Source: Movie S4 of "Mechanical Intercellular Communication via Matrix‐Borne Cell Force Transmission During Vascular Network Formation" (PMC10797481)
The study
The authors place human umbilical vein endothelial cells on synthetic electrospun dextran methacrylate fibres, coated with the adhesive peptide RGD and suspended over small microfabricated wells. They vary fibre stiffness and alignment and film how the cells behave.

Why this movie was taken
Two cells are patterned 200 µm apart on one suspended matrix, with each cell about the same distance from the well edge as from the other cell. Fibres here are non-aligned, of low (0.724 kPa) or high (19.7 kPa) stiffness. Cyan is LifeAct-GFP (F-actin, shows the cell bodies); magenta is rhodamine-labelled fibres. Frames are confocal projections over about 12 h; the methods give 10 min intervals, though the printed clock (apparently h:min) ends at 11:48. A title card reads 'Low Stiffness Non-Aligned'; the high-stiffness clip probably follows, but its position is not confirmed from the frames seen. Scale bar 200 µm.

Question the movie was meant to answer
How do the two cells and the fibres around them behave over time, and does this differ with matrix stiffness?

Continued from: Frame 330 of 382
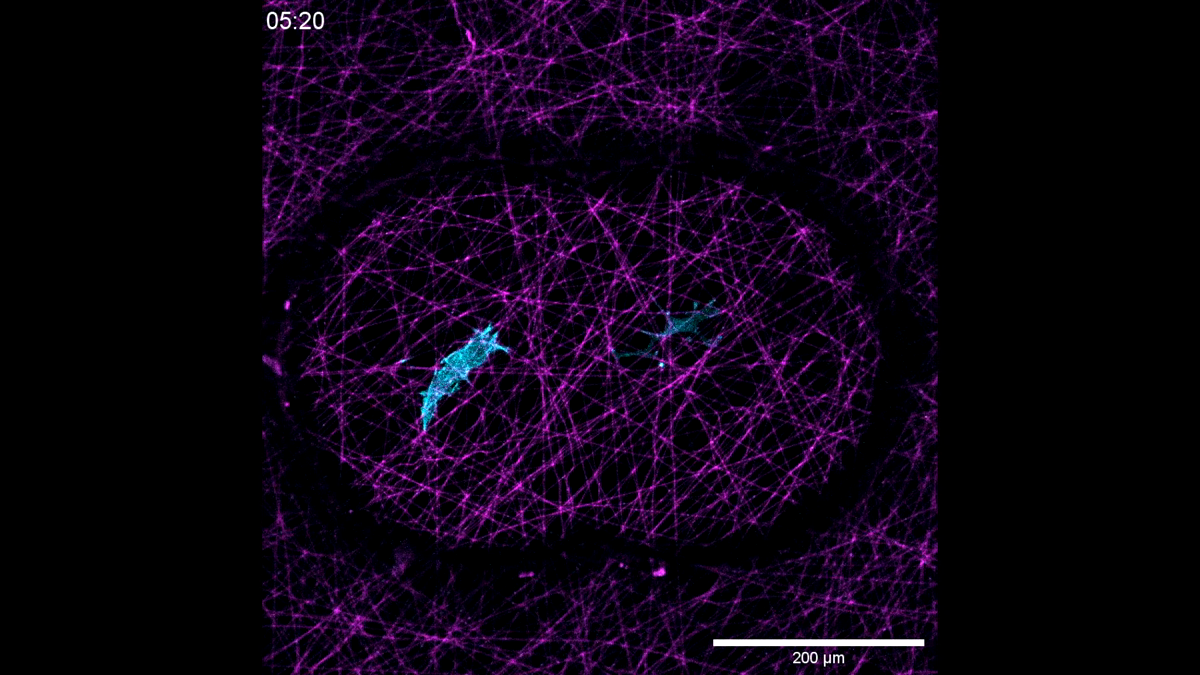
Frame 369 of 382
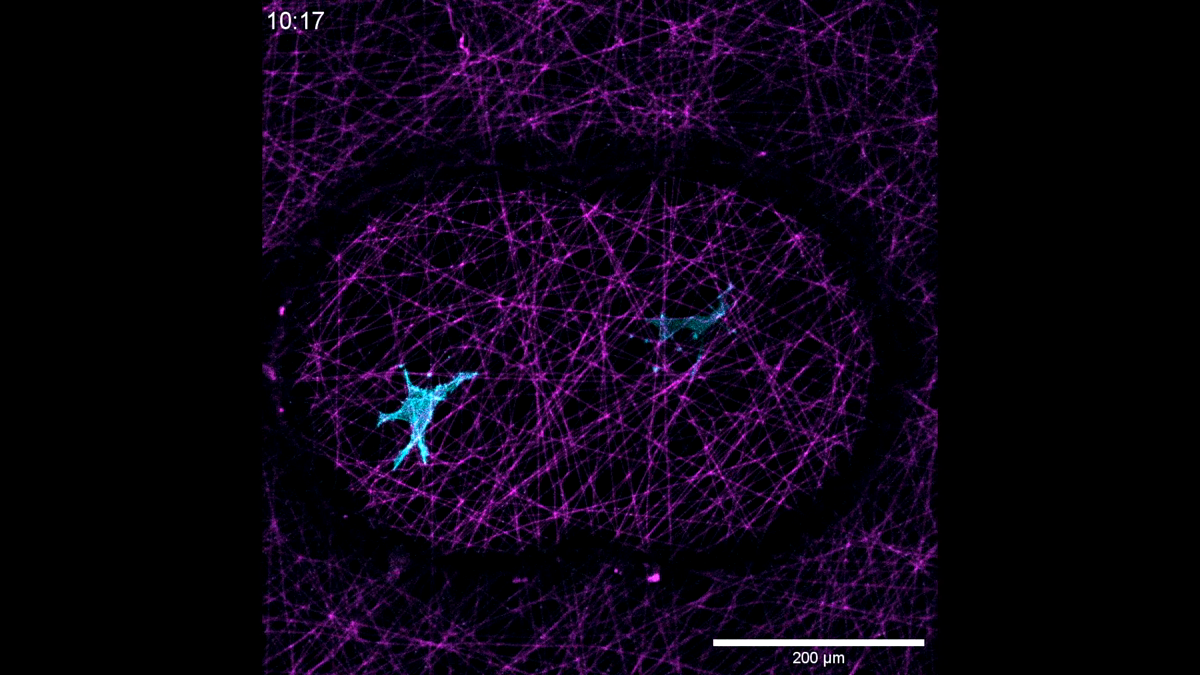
The two endothelial cells on stiff fibres drift further apart, because each keeps sampling the mesh without holding a direction toward the other. The left-hand cell sends a thin F-actin process into the gap by 07:37, but it shortens by 08:34. The body then crawls toward the lower-left well edge, past fibre crossings that keep their arrangement, about 45 µm net of drift. By 10:17 it is star-shaped, forked along two downward fibres. Competing adhesions probably pull it into these shapes until one side releases and myosin II draws it in.

The right-hand cell's process toward its partner withdraws by 06:51. It later re-forms along a diagonal, leaving F-actin-positive fragments, and by 10:17 has spread again toward the gap without net approach.

The bodies are now about 265 µm apart. The soft pair had already met by this time. With no obvious fibre gathering here, this fits a need for a recruited track, although starting mesh and chance remain uncontrolled. A long-range soluble attractant alone looks less likely.

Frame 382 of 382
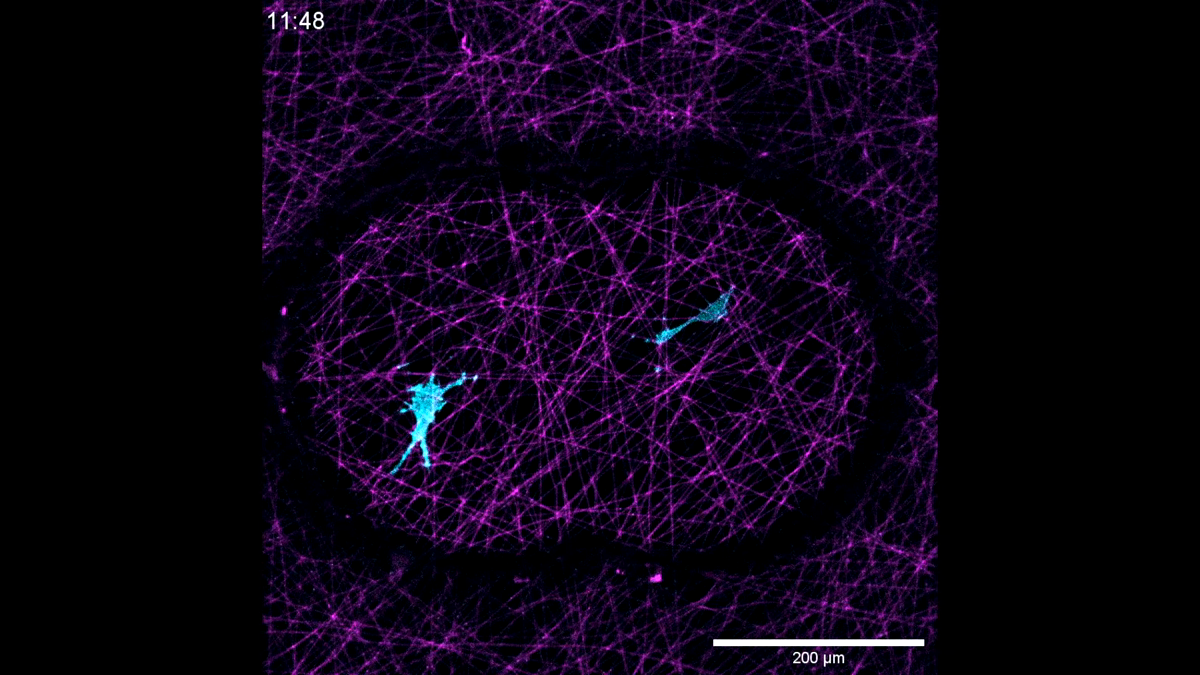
Both endothelial cells end the stiff-fibre clip drawing in protrusions, still apart. The left-hand cell keeps its two downward forks but loses its side arm, which thins to a strand by 11:02 and is gone by 11:14. Its upper spike lets go of the F-actin-positive fragment that already sat on that fibre, and the arm toward its partner shortens to leave a bright bead at its tip. Adhesions at the forks probably outlast the others, so myosin II tension collapses the body onto that axis. The right-hand cell narrows from a sheet spanning several fibres into a spindle along one diagonal. Most of its body lies at the end away from its partner, with a thin neck toward the gap.

The bodies finish about 290 µm apart, partly through this reshaping. Net of drift, fibres have moved about 1 µm over the whole clip and nowhere detectably more than 2-3 µm; the wavy strand beside one fork was already wavy at 00:00, before the cell reached it. Soft fibres were gathered over tens of micrometres and that pair met, whereas these cells spread and crawled without measurable recruitment or contact. This fits stiffness limiting mechanical attraction, but one pair per condition here, with different cell states at the start, cannot establish it.

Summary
Endothelial cells grip RGD-coated fibres, probably through integrins. Actin drives protrusion and myosin II presumably supplies the pull, but LifeAct-GFP does not report force, so fibre movement is the evidence for traction.

On soft fibres, both cells stayed nearly round for about three hours, yet fibres near the left-hand cell had shifted 4-6 µm toward it by 03:20. By 05:10 the right-hand cell pulled harder, and fibres midway across the gap reversed toward it while F-actin of both cells was still 85-95 µm away. The left-hand cell then moved with the mesh around it. The cells were about 215 µm apart at 05:40, both reached into the gap by 06:50, were joined at 07:00 and were barely separable by 08:40. They stretched to about 50 µm apart at 10:20, drew together slightly by 10:40 and were still in contact at 12:00, with fibres gathered around them.

On stiff fibres, both cells were already spread at 00:00, about 205 µm apart. They crawled along fibre directions, swapped protrusions and reversed course, while fibres moved only about 1-2 µm net of drift. A brief approach to about 190 µm near 03:14 was not kept: they were about 265 µm apart at 10:17 and 290 µm at 11:48.

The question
The movie answers partly. It clearly shows different behaviour: the soft-matrix cells gathered fibres over tens of micrometres and met (frames 90–198), whereas the stiff-matrix cells spread and crawled without measurable recruitment or contact (frames 288–382). Their active migration makes poor adhesion an unlikely reason, and a similar fibre length per area makes fibre number an unlikely one.

This fits soft fibres letting traction carry across the gap and tow a partner. The movie does not establish that stiffness is the cause: there is one pair per condition, and the soft cells began rounded and the stiff ones spread. The study's aligned-fibre movie shows the same outcome, with the soft pair meeting and the stiff pair staying apart. Earlier work with endothelial cells on such fibres found graded loss of matrix reorganisation and network formation as fibres stiffened (PMC6327038). Soluble cues and chance remain possible.

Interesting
1. Cells on stiff fibres left F-actin-positive fragments behind (first by 01:08, again through 11:48), and one cell later crawled back toward its own. Strong adhesions may tear membrane from the rear; in other migrating cells, integrins paired with their matrix hold vesicles called migrasomes in place along retraction fibres (PMC5674152). I am confident of the shedding, but identity and guidance are guesses. A tetraspanin-4 label, integrin imaging and laser removal of fragments would test them.

2. The soft pair stretched into a narrow F-actin neck at 10:20, then one cell shortened back toward the other. This may be a load-bearing link, either a cadherin junction or a shared fibre, or ordinary retraction of the outer end. My confidence in tension is low to moderate. VE-cadherin imaging and laser cutting of the neck or fibre would distinguish them.

3. The left-hand soft-matrix cell was probably towed before contact (05:30–06:20): it and the fibres on several sides of it moved together toward the right-hand cell by 20-30 µm. My confidence is moderate. It had slipped back as the right-hand cell's pull grew, as if losing a tug-of-war. Blocking myosin in one cell, or cutting mid-gap fibres at 05:30, would show who pulls.

